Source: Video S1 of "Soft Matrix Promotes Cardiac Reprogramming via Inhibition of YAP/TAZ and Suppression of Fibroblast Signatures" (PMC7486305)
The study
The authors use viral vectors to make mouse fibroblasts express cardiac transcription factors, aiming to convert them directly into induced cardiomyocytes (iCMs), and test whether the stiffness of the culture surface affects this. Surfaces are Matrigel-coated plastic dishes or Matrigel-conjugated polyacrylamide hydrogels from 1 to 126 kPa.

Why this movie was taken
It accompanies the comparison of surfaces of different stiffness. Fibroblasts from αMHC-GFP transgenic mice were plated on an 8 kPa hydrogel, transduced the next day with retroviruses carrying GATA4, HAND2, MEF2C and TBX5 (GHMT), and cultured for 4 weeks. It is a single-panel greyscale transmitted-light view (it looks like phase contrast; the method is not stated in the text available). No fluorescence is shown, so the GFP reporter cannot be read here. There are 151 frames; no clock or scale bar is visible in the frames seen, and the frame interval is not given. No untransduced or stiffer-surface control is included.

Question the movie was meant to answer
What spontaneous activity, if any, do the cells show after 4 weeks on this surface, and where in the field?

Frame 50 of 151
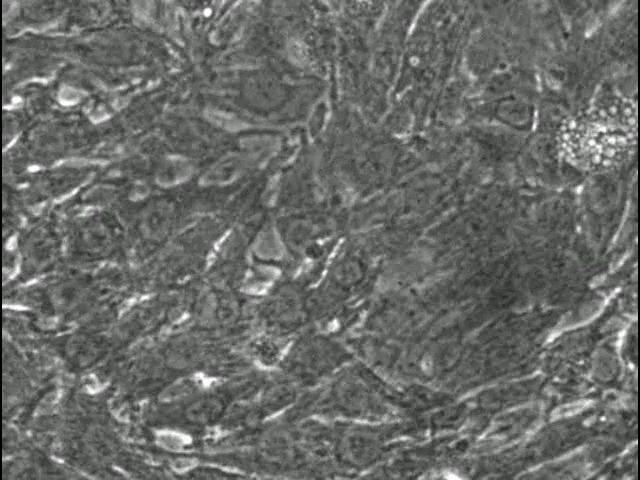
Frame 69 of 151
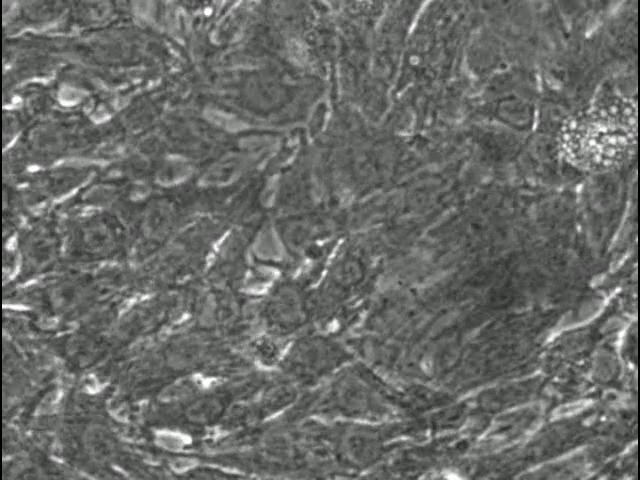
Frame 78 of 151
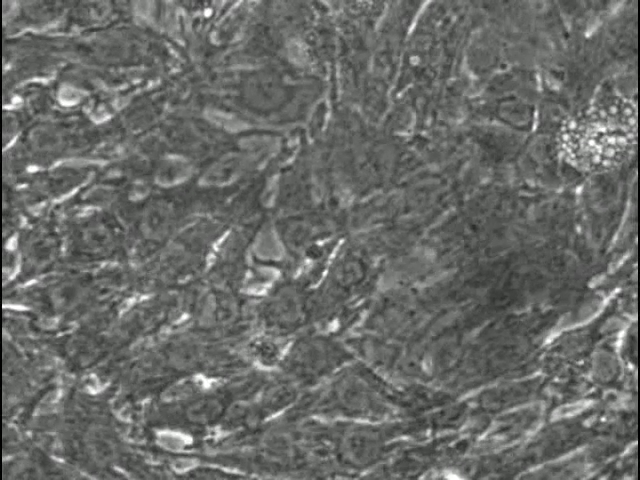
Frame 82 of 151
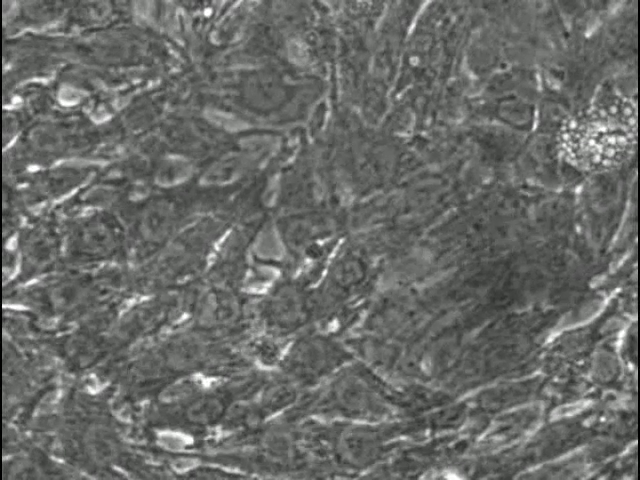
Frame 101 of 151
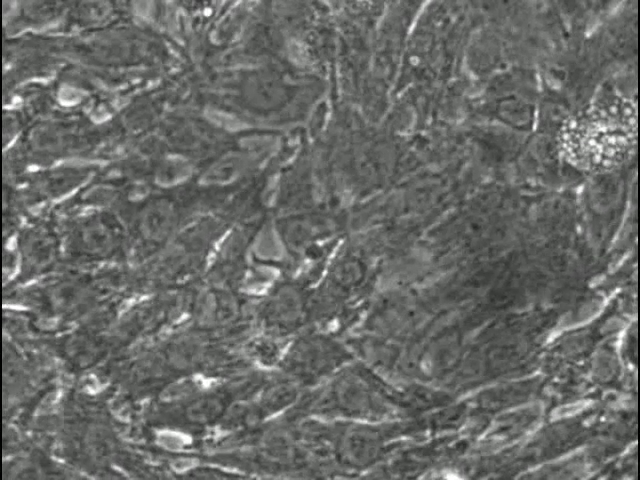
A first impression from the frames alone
The clearest beater falls into an alternating long-short rhythm, with weaker beats mostly after the shorter pauses. Seen (peak times from the notes): beats at frames 33, 50, 65, 84, 98, 118 and 131, and a contraction still growing at 151. Pauses from frame 50 are 15, 19, 14, 20, 13 and at least 20 frames, so neighbouring pauses sum to a nearly constant 33-34 frames. The short pauses shrink slightly (15, 14, 13). Recorded shortening is about 8, 9, 6, 9, 8 and 11% after short, long, short, long, short and long pauses. The notes saw one early, shallow beat and judged it anecdotal; taken together, three short-long pairs form a pattern. Known: in heart muscle, incomplete recovery of calcium release or store refilling links a short interval to a weaker beat, and alternation is a recognised instability of calcium cycling. Inference: this cell may be entering period-two pacing from immature calcium handling, or may be locked to an unseen neighbour. Amplitudes differ by subpixel amounts and there are few cycles, so it is a lead.

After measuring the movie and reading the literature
One reprogrammed heart-like cell beats long-short, long-short
In one of eight beating regions measured in a dish of fibroblasts turned into heart-like cells, seven successive pauses alternated long and short, and from the third of these beats on each beat after a short pause was weaker than its neighbours; the cause was not tested.

The cause could not be tested: there is one movie, no calcium or voltage signal, and no isolation or drug. One test of a self-driven rhythm also failed in part, as described below.

What is seen is firm. Eight beating regions were tracked, mostly out of step with each other. One, just above and right of the wedge-shaped cell, shortens between two ends with peaks 10 to 25 times the baseline noise. From frame 33 its pauses run 17.3, 15.5, 18.3, 14.5, 19.4, 13.3 and at least 20.2 frames. Neighbouring pauses sum to 32.6-33.8 and the difference grows. A second tracker agrees within 0.1 frame. From frame 50 all three beats after short pauses are weaker than both neighbours, in 12 of 12 trackings.

The pattern belongs to 1 of 8 regions. Among six others with enough beats, none of 45 seven-pause windows alternates throughout. Shuffling gives P = 0.0004 for the constant pair sums, and simulation about 0.002 across eight cells, but the run was chosen afterwards, and including the preceding 21.9-frame pause removes significance (P = 0.14). Drift, compression keyframes and the stray frame 105 do not explain it.

Beat strength follows the preceding pause in this unit (rho 0.82, p = 0.017, n = 7), though detrending weakens it (p = 0.08) and the 13.3-frame pause gave a stronger beat than the 14.5-frame one. Across the field the link is nominal in 4 of 8 regions, survives correction in 1, and is negative in 1, so I do not claim it as general. The unit is relaxed before each beat.

Two mechanisms remain. An intrinsic period-two instability (about 0.4) suits the growing alternation, but its fitted rule predicts a 10-frame pause after the first long one, where 17.3 was seen. Two regular triggers of slightly different period (about 0.3) fit the last eight beats more tightly (0.08 frame), but need beats near frames 0 and 16 that are absent. Simple locking to five tracked neighbours was not found. Calcium refractoriness is inference only.

The paper shows no beat-to-beat series for this movie. Its single 8 kPa calcium trace has nearly equal heights, and velocities come from averaged waveforms. The nearest known result is drug-induced contraction alternans in human iPSC-cardiomyocyte sheets. What remains new is one unpaced, directly reprogrammed unit in which pause and strength alternate together: a well-measured single lead.

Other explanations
1. Two regular triggers driving the same unit (parasystole-like), about 0.3. For: beats 33, 65, 98, 131 fit a 32.73-frame clock and 50, 84, 118, 151 a 33.69-frame clock, residual SD 0.084 frame, tighter than the map's 0.26, though with four parameters for eight beats; predicts the near-linear drift of the short pauses. Against: extrapolation requires beats near 0 and 16; S is flat at frames 1-7 and 14-20 and the beat falls at 10.7. A start or shift of a clock after beat 11 would rescue it. Identical maps exclude two contractors, not two triggers.
2. Chance order in an irregular beater, about 0.15. For: post hoc, few beats, P = 0.14 with first pause. Against: pair-sum P = 0.0004 from beat 33, 0.0019 over 8 simulated cells; none of 6 comparison regions comes close.
3. Gating by a neighbour, about 0.1. Against: phases relative to B, E, I, C, H scattered (approximate Rayleigh p 0.24-0.99). Untracked cells and higher-order locking were not tested.
4. Artefact, <0.05. Against: two trackers agree, other regions do not share the rhythm, keyframe phase differs, frame 105 not responsible. The file's capture timing is unknown.

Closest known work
Nearest: PMC11666346 (opened, passages): human iPSC-cardiomyocyte sheets show strong-weak alternation of contraction and calcium after isoproterenol, paced and spontaneous. Same: alternating strength in cultured cardiomyocytes. Left as new: a directly reprogrammed mouse cell, no stated drug or pacing, and the pause alternating with strength, in n = 1.
PMC5968354 (opened, passages): video of sinoatrial tissue; contraction strength correlates with interval in most cases, weak or negative in some. Same link and same spread; no alternation in passages read.
PMC4062511 (opened, passages): guinea pig sinoatrial cells, no cycle-length autocorrelation at lags 1-20. Same measure, opposite result.
PMC8178324 (opened, passages): isolated mouse and hES cardiomyocytes have widely dispersed intervals; beat order not analysed in passages read.
PMC11458432 (opened, passages): soft gel (about 12 kPa) versus glass in paced calcium alternans of confluent tissue; not iCMs.
PMC4452796 (opened, word search only, no match).
PMC3390356, PMC3563653, PMC9855423, PMC10209431: abstracts only, paced alternans and its calcium basis.
No hit reported period-two beating in directly reprogrammed cells; the search covers titles and abstracts of open papers only.

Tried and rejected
Pause-to-pause map: good from beat 33, fails on the first pause (10.2 predicted, 17.3 seen). Pause-strength link as a general rule for the field: not supported after restricting to relaxed beats (4 of 8 nominal, 1 of 8 corrected; C dropped to p = 0.08; E negative). Alternation in other regions: 0 of 45 windows. ICA did not isolate cells. Loop and time-gap tests found only stray frame 105. Keyframe locking and unfinished relaxation rejected. Two superposed contractors rejected by identical maps. Simple phase-locking to five neighbours not found. Peak lists for C, D, G, H are less certain than for A, B, E.

